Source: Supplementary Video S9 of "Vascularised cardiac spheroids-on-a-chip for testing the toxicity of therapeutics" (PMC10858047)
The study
The authors make spheroids from human iPSC-derived cardiomyocytes, human cardiac endothelial cells and human cardiac fibroblasts (4:2:1, about 3800 cells each). They keep them in suspension, in fibrin gel, or in microfluidic chips with a blood-vessel-like network, and compare their structure, function and response to a drug.

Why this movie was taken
It is the time-0 baseline for the carrier control (0.1% DMSO in medium, no drug) on a spheroid in suspension in a low-attachment well plate, at day 10 of the experiment. It was filmed before DMSO was added; companion movies show 3 and 120 min after. Single bright-field view, 10x objective, no fluorescent marker; the dark round body is taken to be the spheroid. The methods give 60 frames per second for recording, but the playback speed of this file is not stated. No clock or scale bar is printed. The file number matches the video number; no label in the frames confirms it.

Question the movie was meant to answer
Does the untreated spheroid contract, and if so, how often and how regularly?

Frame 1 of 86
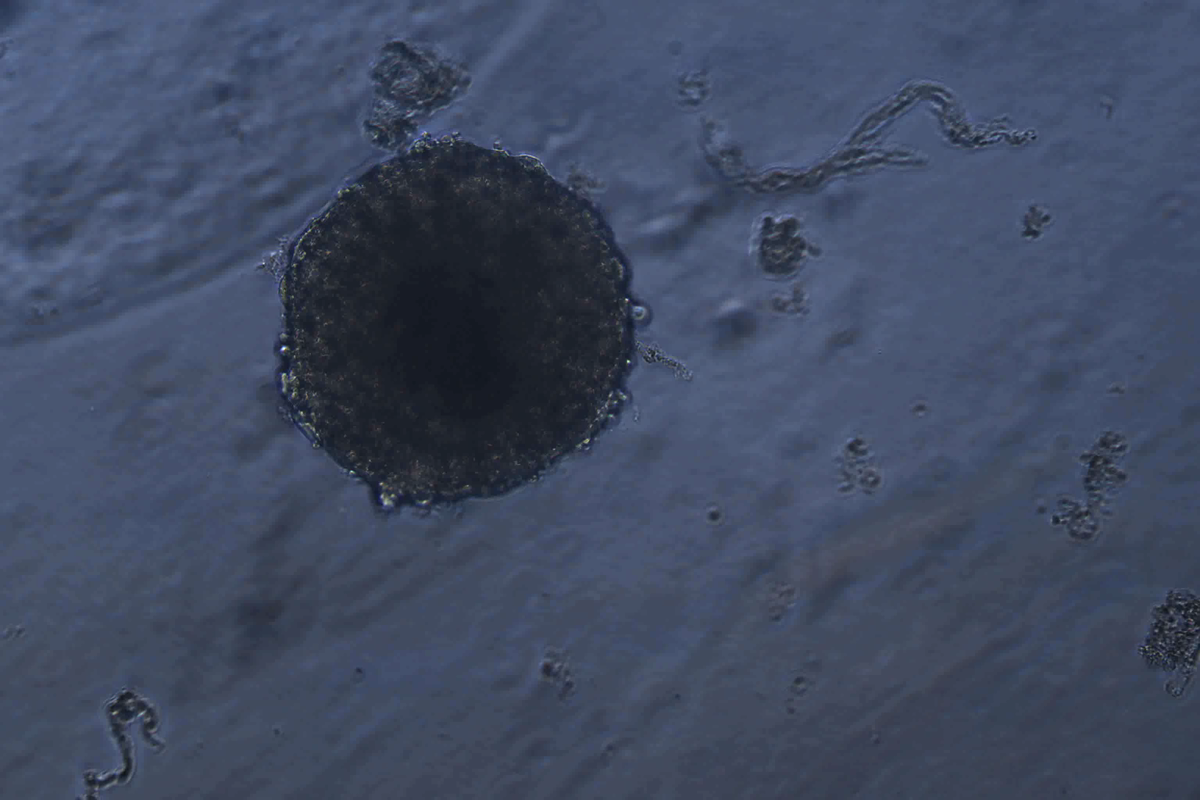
The spheroid is a miniature piece of heart tissue, built from about 3,800 cells: human iPSC-derived cardiomyocytes that contract, cardiac endothelial cells, and fibroblasts that supply matrix and mechanical support. In such tissue, spontaneously active cardiomyocytes fire action potentials, calcium enters and triggers further release from the sarcoplasmic reticulum, and myosin pulls on actin until the calcium is pumped away again. Gap junctions pass the excitation between cardiomyocytes, so a well-coupled spheroid shortens as one body without a nerve or pacing electrode. This recording asks whether that happens, and how regularly, before the DMSO carrier is added; it sets the spheroid's own baseline.

At day 10 the cells hold together as one compact, nearly round body with a continuous edge, which indicates lasting cell-cell adhesion. The centre transmits least light, as expected where the tissue is thickest, so its darkness alone does not show a dead core. A few rounded cells or blebs sit on the rim, probably loosely attached or dying cells, and the clumps and strands lying around it are probably shed cells and matrix. A single frame cannot tell whether the muscle is relaxed or contracted; inward movement and recoil of the rim relative to that surrounding material would reveal a beat.

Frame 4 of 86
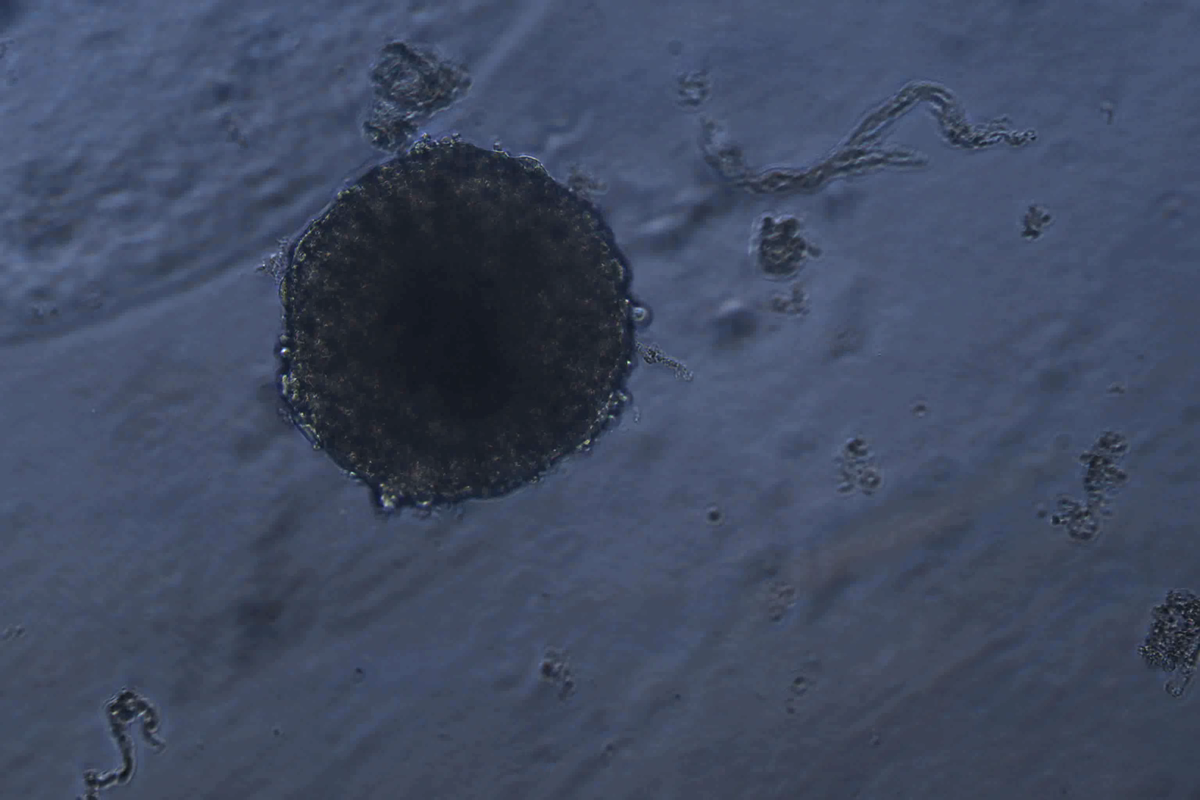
The spheroid makes no visible contraction over these three frame steps. Its rim, the rounded cells attached to it and the mottled tissue just inside all keep their positions relative to the surrounding shed material, so the cardiomyocytes produce no shortening large enough to see.

This is most simply read as muscle at rest between beats, with cytosolic calcium low and few myosin heads bound to actin, but bright-field images show neither calcium nor voltage, so that state is inferred. If the file keeps the 60 frames per second given in the methods, the interval is only about 50 ms. Cardiac spheroids made from iPSC-derived cardiomyocytes and fibroblasts have been reported to beat spontaneously about twice a second at 10 days of culture and once a second at 30 days [PMC7033479], so a pause this short cannot distinguish a beating spheroid from a silent one. It does provide a stable outline against which a later inward pull can be judged.

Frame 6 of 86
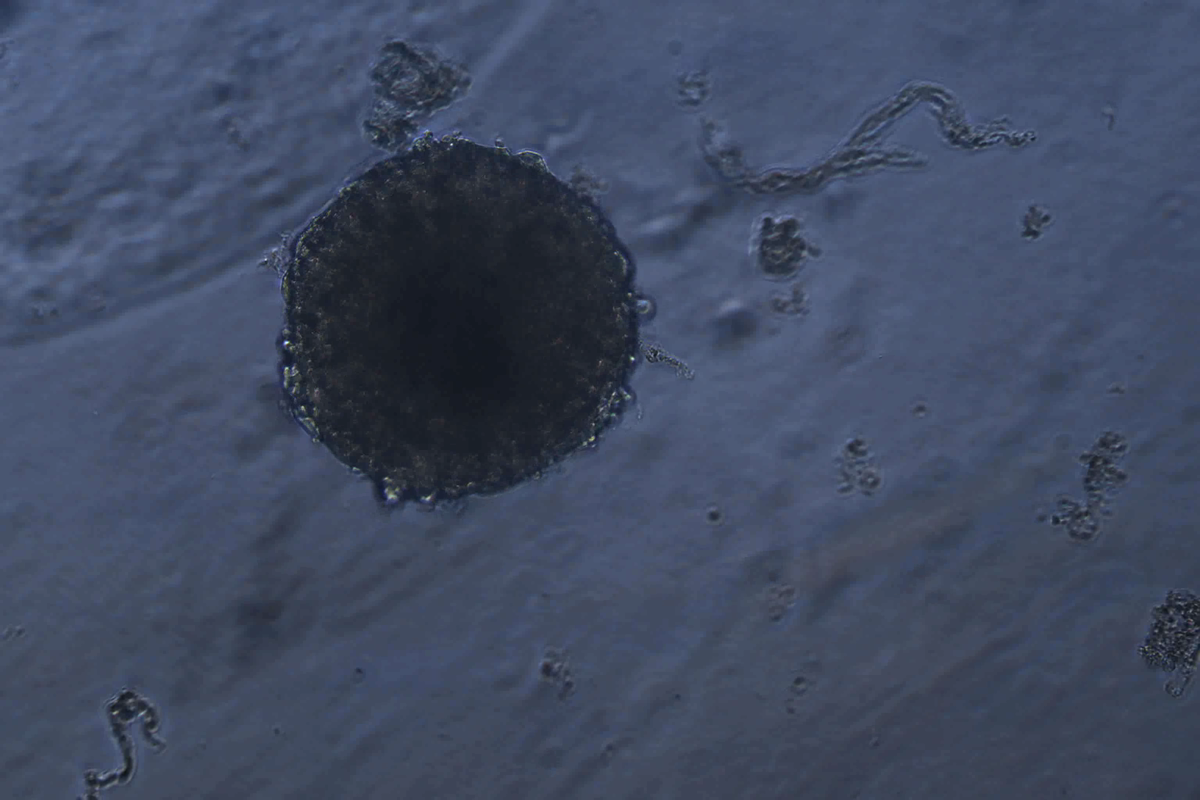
The cardiomyocytes appear to have begun a contraction, and the pull starts at one end of the spheroid. By frame 5 the pole opposite the large adjoining clump of shed material has been drawn about 1% of the diameter toward that clump, while the clump-side pole has not moved, so the tissue is shortening along this axis. By frame 6 the far pole has moved about 1.5%, and the clump-side pole and both flanks have followed in the same direction by about 1% or more. The clump itself is nudged along slightly, but debris farther away stays put, so stage drift cannot explain it.

Much of the motion by frame 6 is therefore the whole spheroid being shifted by its own contraction, with about 1% true shortening on top. The bleb-bearing flank moves outward, but the opposite flank moves inward, so the body hardly widens. Calcium-activated myosin is the likely motor, with adhesions passing the pull through the tissue. The far pole may lead because it holds more or better aligned muscle, because it is mechanically freer, or because excitation reaches it first; motion alone cannot say.

The previous interval's stillness now fits a pause before a beat. Recoil would support this reading; one movement gives no rate or regularity.

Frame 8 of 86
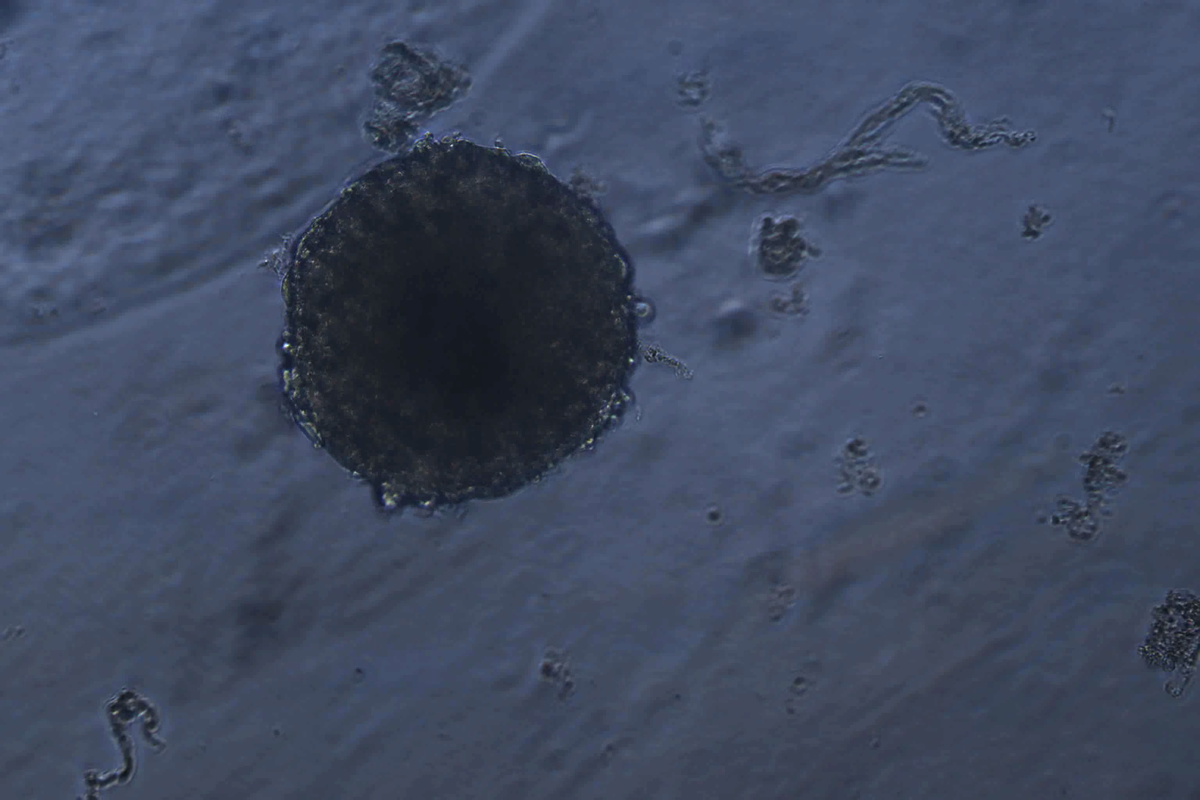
The cardiomyocytes are now relaxing, and the spheroid recoils from its contraction. The pole that had been pulled toward the adjoining clump moves back outward first, by roughly 1.5% of the spheroid's diameter with its rim cells, and by frame 8 it has nearly regained its resting place. The flanks and the clump-side pole have only begun to return, and the clump comes back slightly with them. The body has thus recovered its length before it has recovered its position. This reversal of the earlier deformation supports a beat over drift or a lasting change of shape.

Relaxation probably follows calcium removal by SERCA and the sodium-calcium exchanger: myosin detaches, and stretched or compressed elements such as titin, fibroblasts and matrix restore the shape. The far pole that shortened first also lengthens first, as expected if it is the most contractile or least restrained part.

Shortening and much of the recoil fit within about four frame steps. At 60 frames per second that would be roughly 70 ms, short for an iPSC-cardiomyocyte twitch, which often lasts hundreds of milliseconds. Frames 2-3 and 6-7 are also near-identical repeats, so the file has probably been resampled and its frame steps are not a reliable clock. Rate and regularity still need further beats.

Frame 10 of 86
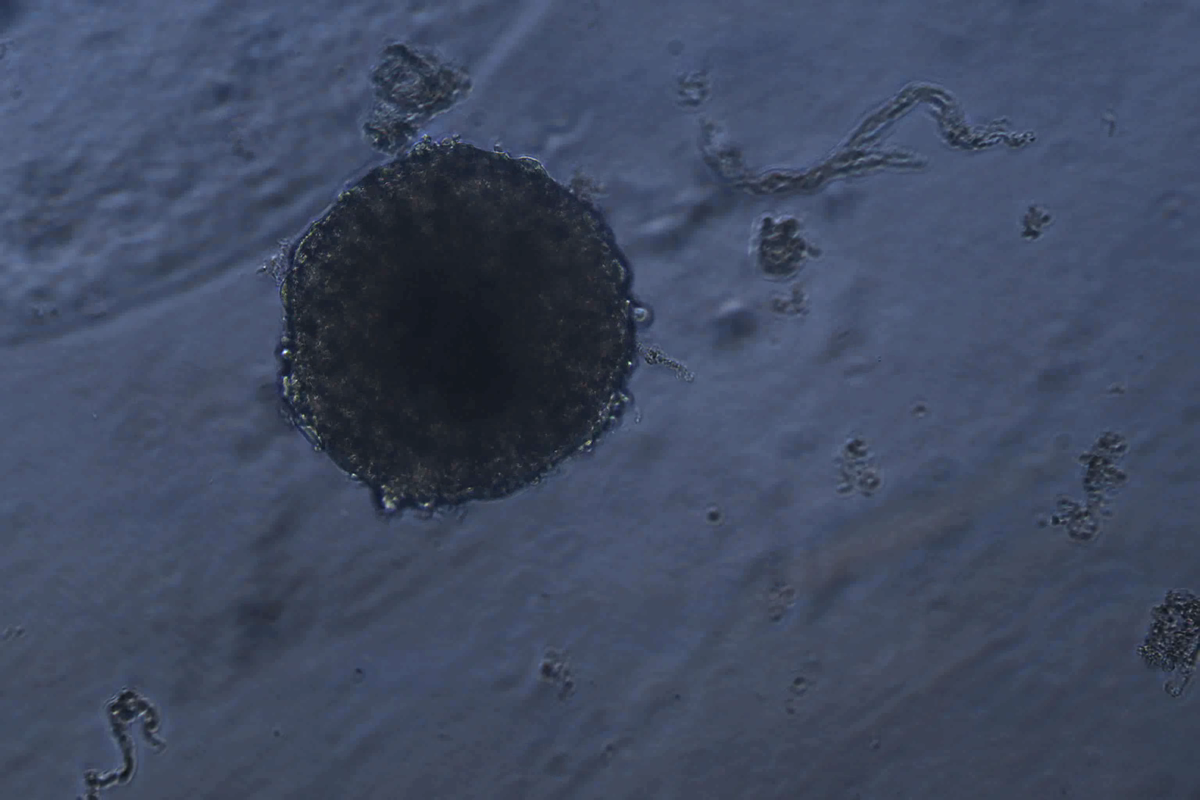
The spheroid finishes relaxing by moving back as a whole, its far pole having already lengthened. Its clump-side pole and bleb-bearing flank now shift away from the clump's side by almost 1% of the diameter and the flank opposite the bleb by about 1.7%, while the far pole adds less than 0.7%. Its length along the contraction axis hardly changes. The clump follows a little way. Most of this occurs by frame 9, with little more by frame 10, when the tissue is at rest again.

A slowing return is expected as the last myosin cross-bridges detach and the stored elastic force runs down against viscous tissue and medium, although the images cannot separate these causes. The parts farthest from the leading pole lag it by about a frame in recoil as well as in the pull. That fits a local shortening whose force is passed through adhesions to the rest of the body, or a small delay in activation; it does not prove either.

Relaxation outlasts the visible shortening. This is still the same beat, so its rate remains unknown.

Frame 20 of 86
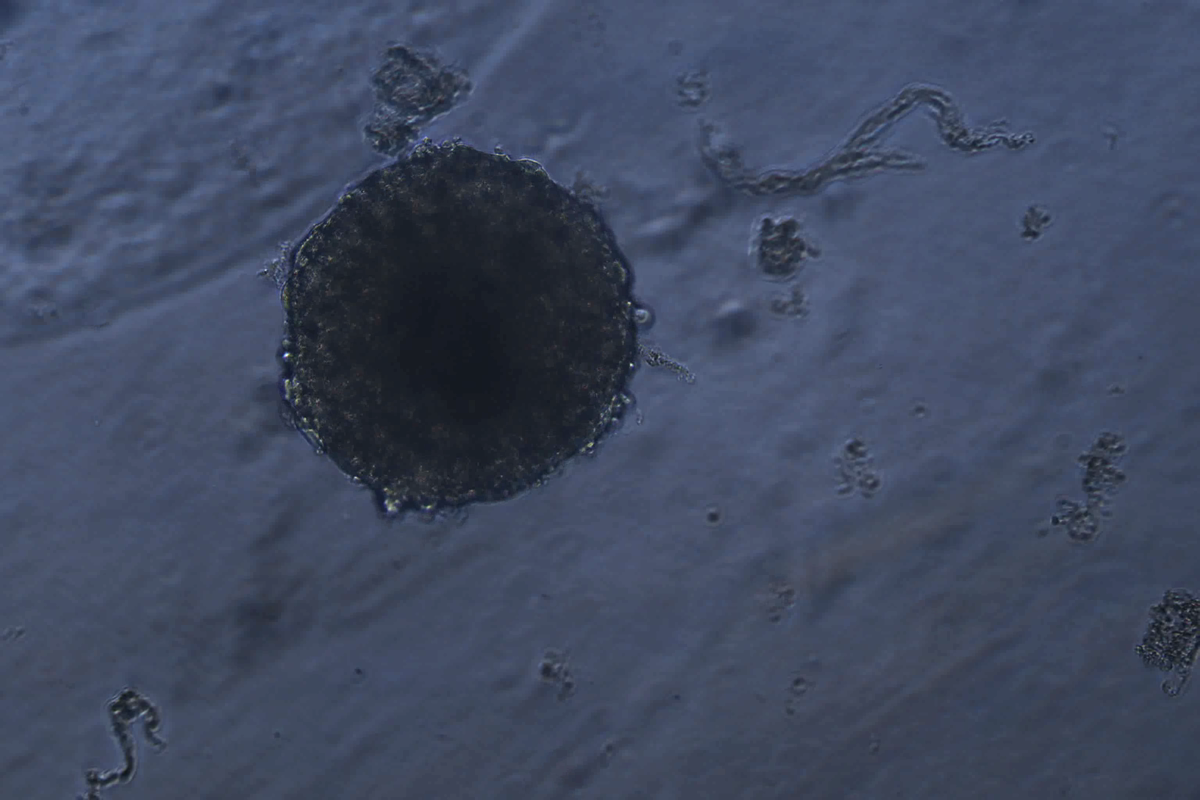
The cardiomyocytes rest and then contract again, so the spheroid seems to be beating repeatedly. Its outline holds almost still from frame 10 to 15. At frame 16 the far pole is pulled about 1.5% of the diameter toward the clump, and the flanks and clump-side pole move the same way; the clump is nudged along as before, while debris farther away is not. By frame 17 the far pole has recoiled about two-thirds of the way while the flanks remain displaced, and by 20 the beat has reversed.

The pattern matches the first beat, which suggests the same mechanical layout of myofibrils, adhesions and contacts is loaded each time. Spontaneous depolarisation of the cardiomyocytes probably triggers it. The spheroid's size and rim are unchanged, but it settles up to about 1% of its diameter beyond its position at frame 15, and the clump shifts with it, so this is displacement without lasting deformation.

The contracted states near frames 6 and 16 lie about 10 frames apart. At 60 frames per second that would mean about 360 beats per minute, implausibly fast for such tissue, which strengthens the doubt about playback timing. One interval cannot establish regularity.

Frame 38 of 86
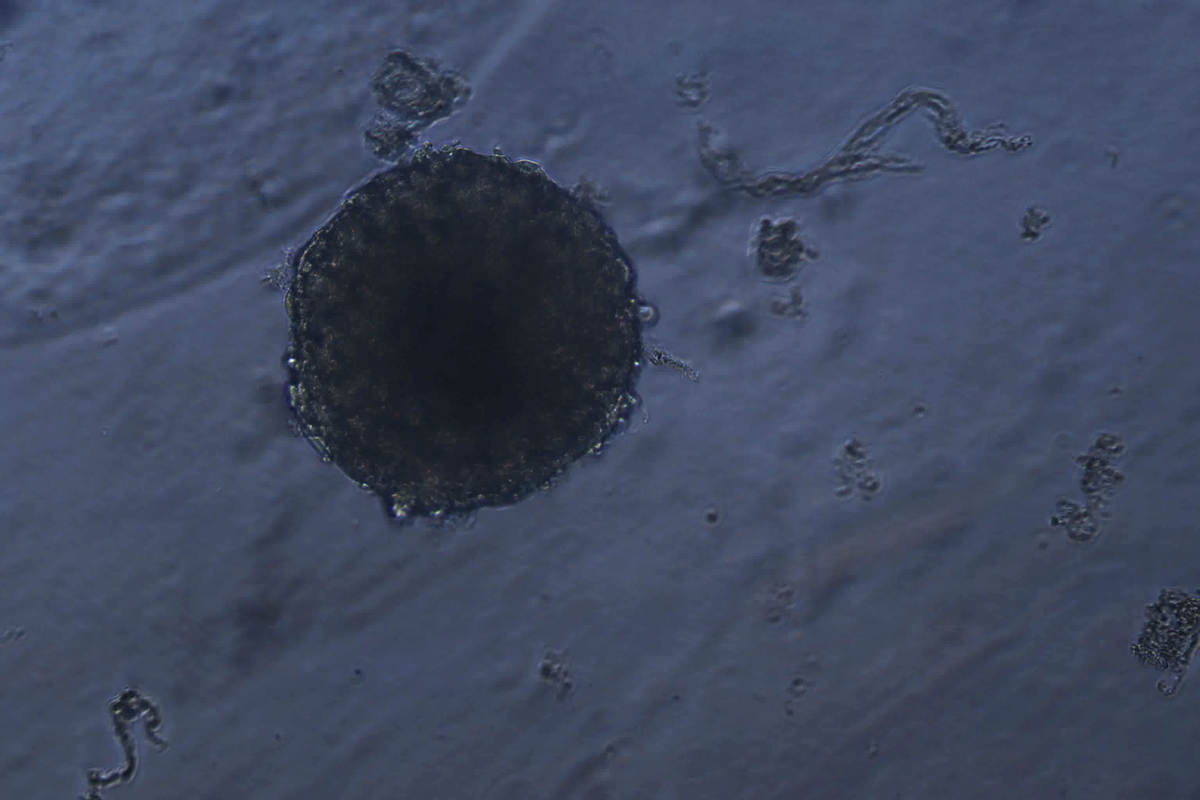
The cardiomyocytes beat twice more in this interval, so spontaneous contraction now looks sustained. At frames 25-26 the far pole is drawn 1.5-2% of the diameter toward the clump and the rest of the body follows; recoil is under way at 27 and mostly done by 28. The spheroid settles and rests to 34. At 35 the far pole is pulled in again, with the clump-side pole moving less until 36-37. By frame 38 the far pole is back, while the clump-side pole and the flanks remain displaced by up to about 1%, because their recoil lags.

The same sequence of far pole first and clump side later suggests that a stable arrangement of muscle and contacts directs the strain. It does not locate the pacemaker, because motion is not voltage. Between beats the resting spheroid and its clump shift together by about 1.5-2% of the diameter from 20 to 34, without a change of size.

Contracted states near 6, 16, 25 and 36 are about 9-11 frames apart. That is close to the limit set by whole-frame sampling, so the rhythm looks regular so far, probably from spontaneous depolarisation in coupled cardiomyocytes.

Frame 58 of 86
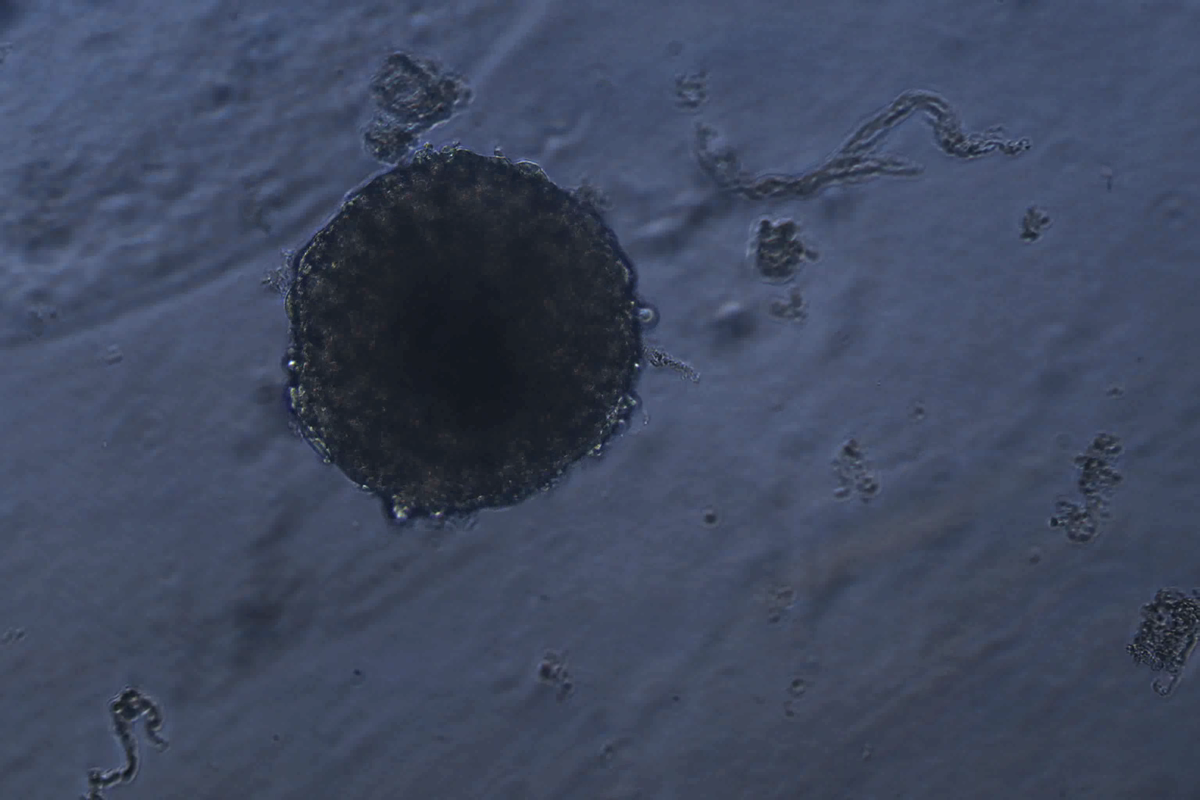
The spheroid keeps up spontaneous beating with unchanged mechanics, completing one beat and most of another. It finishes its earlier recoil by about frame 40 and rests to 43. At 44 only the far pole edges inward, by less than half a percent of the diameter, and by 46 it is drawn about 2% toward the clump, with the clump-side pole, flanks and clump following. Recoil is partial at 47-48 and almost complete by 50. After a rest to 54 the far pole is pulled in about 2% at 55-57, and by 58 it has largely recoiled while the flanks lag. A quick pull followed by slower return fits rapid calcium release and slower calcium removal and viscoelastic recovery.

The small local movement at 44 shows the pull beginning at the far pole before the rest of the body moves, as at frame 5.

Contracted states near 36, 46 and 55 are again 9-10 frames apart, consistent with steady pacemaking in coupled cardiomyocytes. The size, rim and attached cells show no lasting change, and the slow shift of the resting spheroid has almost stopped, so the pre-DMSO baseline looks mechanically stable. Without reliable playback timing, beats per minute remain unknown.

